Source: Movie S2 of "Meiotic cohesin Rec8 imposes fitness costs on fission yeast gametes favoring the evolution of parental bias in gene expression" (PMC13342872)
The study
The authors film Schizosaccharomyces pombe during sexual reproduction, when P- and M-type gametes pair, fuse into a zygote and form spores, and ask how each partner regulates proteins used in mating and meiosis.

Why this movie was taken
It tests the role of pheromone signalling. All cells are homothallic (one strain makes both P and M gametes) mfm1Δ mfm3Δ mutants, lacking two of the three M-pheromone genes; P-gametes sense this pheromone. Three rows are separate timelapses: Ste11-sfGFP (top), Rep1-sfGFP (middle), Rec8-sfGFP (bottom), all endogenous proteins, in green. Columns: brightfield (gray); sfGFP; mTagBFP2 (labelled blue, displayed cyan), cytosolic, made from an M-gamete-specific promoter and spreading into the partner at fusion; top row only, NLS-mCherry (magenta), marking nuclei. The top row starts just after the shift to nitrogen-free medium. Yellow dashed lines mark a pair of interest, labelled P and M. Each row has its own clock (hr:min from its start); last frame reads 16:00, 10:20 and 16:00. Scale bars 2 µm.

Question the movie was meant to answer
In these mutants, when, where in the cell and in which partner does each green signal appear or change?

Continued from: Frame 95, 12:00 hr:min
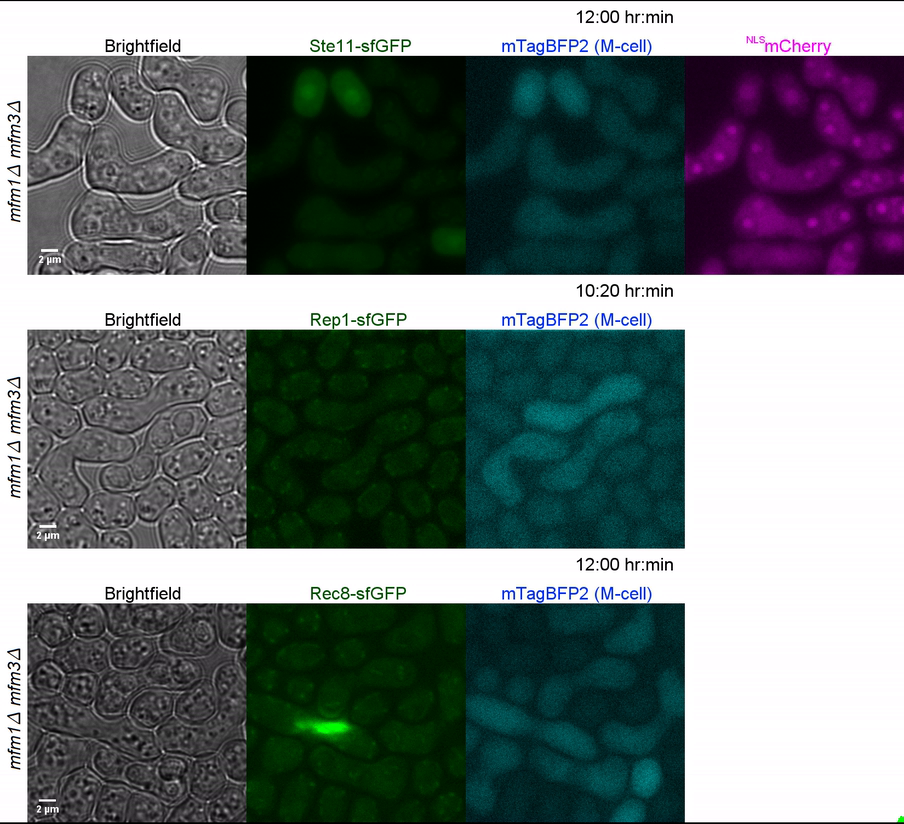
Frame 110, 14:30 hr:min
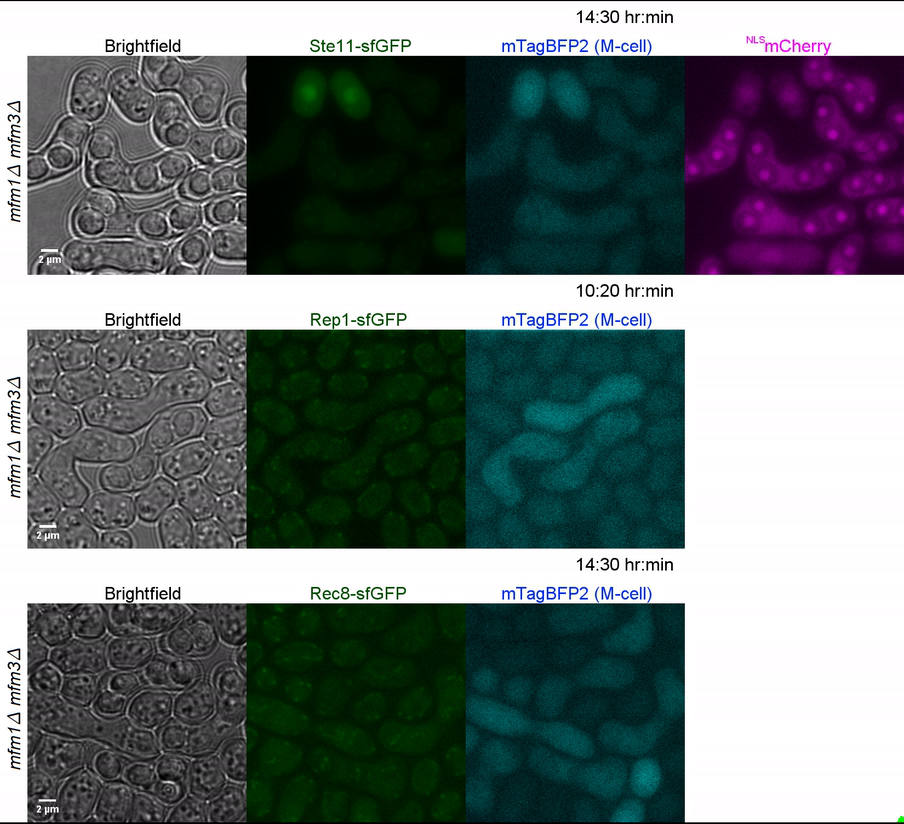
Meiosis now completes in most zygotes. The newest Rec8 zygote ends its stretched, shuttling phase: the nucleus shortens to a bar by 12:20 and a compact block by 12:50-13:00. At 13:10 Rec8 has parted into two well-separated masses, one in each half of the zygote, already dimmer than the block; by 13:20 only faint residues remain, and they disappear by 14:00. This order fits horsetail arrest, homologue segregation at meiosis I and separase cleavage. In other work Rec8 falls within about 15 minutes of meiosis I to a centromeric focus in each nucleus that lasts until meiosis II (PMC8061692), which could be the residue here. The split comes about 3 hours 40 minutes after fusion, similar to the earlier zygotes.

In the Ste11 row, smooth round spores form from about 13:20 inside the older zygotes, alongside sharply confined NLS-mCherry nuclei, while Ste11 stays low. The pair that fused by 10:40 lags, with diffuse NLS-mCherry and no clear spores.

The two unfused upper cells, both strongly mTagBFP2-positive, keep a weakened nuclear Ste11. One brightens briefly around 13:20 and falls again, which could be a pulse or a focus change; the other does not recover. Both are probably M-cells without an available partner, so nuclear Ste11 persists without fusion, though it declines, whereas zygotes clear it.

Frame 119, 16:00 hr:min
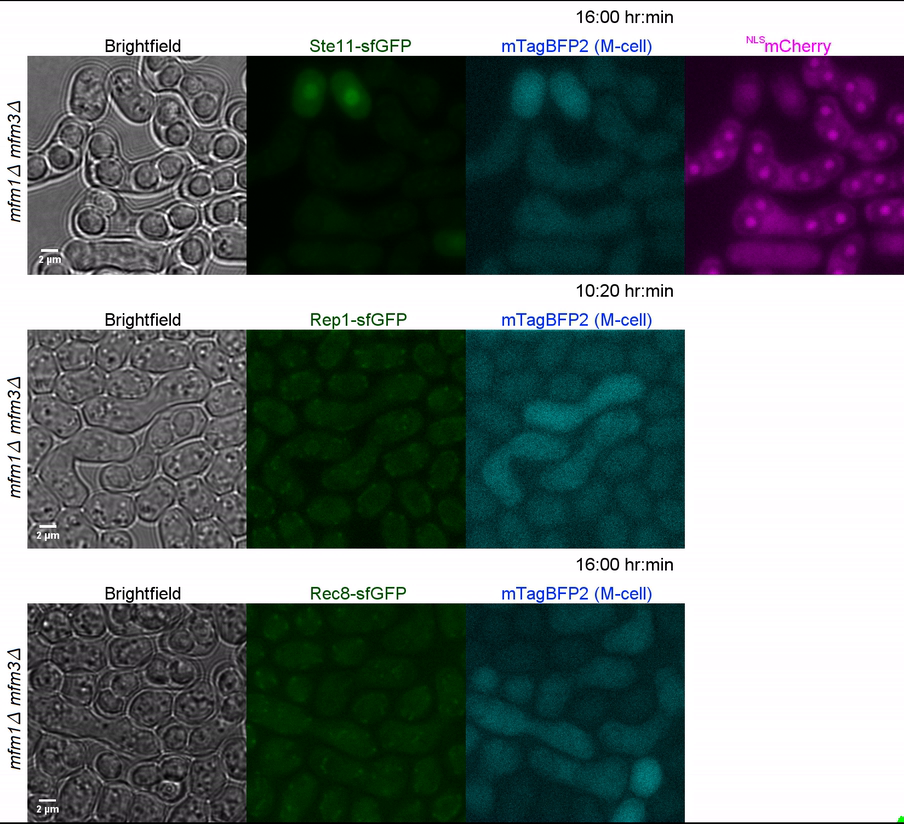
The Ste11-row zygotes are now mainly maturing their spores. Round bodies gain crisper, darker outlines, probably as spore walls thicken, and the central zygote keeps four compact NLS-mCherry nuclei at matching positions, as expected after two meiotic divisions. Cytosolic mCherry still fills the space around them, so the ascus has not broken down. The late-fusing pair still has diffuse NLS-mCherry and no clear spores. Ste11 stays low in zygotes but nuclear in both unfused M-cells, fluctuating around two thirds of its 08:30 level, so starvation and M identity can sustain it without fusion.

No nuclear Rec8 returns. The newest Rec8 zygote still lacks clear spores two hours after its last Rec8 patches vanished, and the strongly mTagBFP2-positive unfused cells remain Rec8-negative. Rep1 has no new data.

Overall, Rec8 begins in the M-cell in five of the six pairs I could follow and surges after fusion. Rep1 rises in M first in all three pairs, yet each P-cell starts it before mTagBFP2 arrives. Ste11 leads in M and the P-cell catches up before fusion. The study's wild-type movie shows the opposite order, with P-cells ahead for all three proteins, so losing two M-factor genes probably delays P specifically rather than revealing a built-in M lead.

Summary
Starved fission yeast divide without regrowing, pair, fuse and enter meiosis as zygotes. Ste11 switches on mating genes, Rep1 supports premeiotic gene expression, and Rec8 holds sister chromatids together. With only *mfm2* left, P-gametes should receive weak M-factor, but mating still succeeds.

In the top row, Ste11 becomes nuclear in the short daughter cells by 01:50. It strengthens until fusion at 06:40-07:00, disperses with NLS-mCherry about 20 minutes later and fades, and zygotes carry maturing spores by 16:00. Rep1 is a brief nuclear pulse: in the marked pair it rises in M at 02:00 and in P weakly from 02:10, distinctly by 02:50. The cells mix at 03:00, the nuclei join by 04:00, and Rep1 nears background by 05:40. Later pairs repeat this.

Rec8 starts weakly in the marked M-cell by 03:00, reaches the P-nucleus by 03:30 and then surges. Its elongated mass moves as expected for horsetail prophase, splits in two at 06:50 and is nearly gone at 07:00, probably through cleavage at meiosis I. A late pair fuses at 09:30, splits its Rec8 at 13:10 and has nearly none by 13:20.

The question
All three signals are mainly nuclear, and M usually leads. Ste11 appears in both partners before fusion, about 1.8 times stronger in M at 04:40, but P catches up by 06:20; staggered divisions confound the early gap. Rep1 rises first in M in all three pairs (02:00, 02:00, about 05:00), and in P before mTagBFP2 transfer (02:50 versus 03:00; 03:50 versus 04:10; 06:10 versus 06:30). Rec8 is M first in five of six pairs, with P clear only around fusion (03:30, 09:30); in one pair P shows faint Rec8 at 06:20, just before mixing. A strong zygotic rise follows. In the study's wild-type movie P-cells lead for all three proteins. The reversal supports P-cells needing full M-factor to induce these proteins early, though each mutant comparison here rests on few pairs.

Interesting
1. Ste11 and NLS-mCherry leave the nucleus together about 20 minutes after cytoplasms mix. NLS-mCherry stays largely diffuse, with elongated patches, until about 11:10. Wild-type zygotes in the study's other movie also show diffuse NLS-mCherry, so this is not an effect of the mutations. Nuclear import or envelope integrity may change around karyogamy, well before the known mixing at anaphase II (PMC4735346). The cause is a guess; imaging a nucleoporin, an envelope marker and a second import reporter would test it.

2. Unfused, strongly mTagBFP2-positive M-cells keep a weakened nuclear Ste11 to 16:00, while comparable cells in the Rec8 row stay Rec8-negative. Rec8 may need stronger local signalling from a partner than Ste11 does. I am moderately confident, because the proteins were filmed in different cells. Tagging both in one strain and adding P-factor to isolated M-cells would test it.

3. Rec8 becomes clear in the P-nucleus within about 10 minutes of mTagBFP2 transfer in most pairs. Import of M-made protein or the P-cell's own late synthesis could explain it, and the one pair with P signal before transfer keeps the second open. Tagging Rec8 in only one parent, or photoconverting the M-cell pool before fusion, would identify the source.

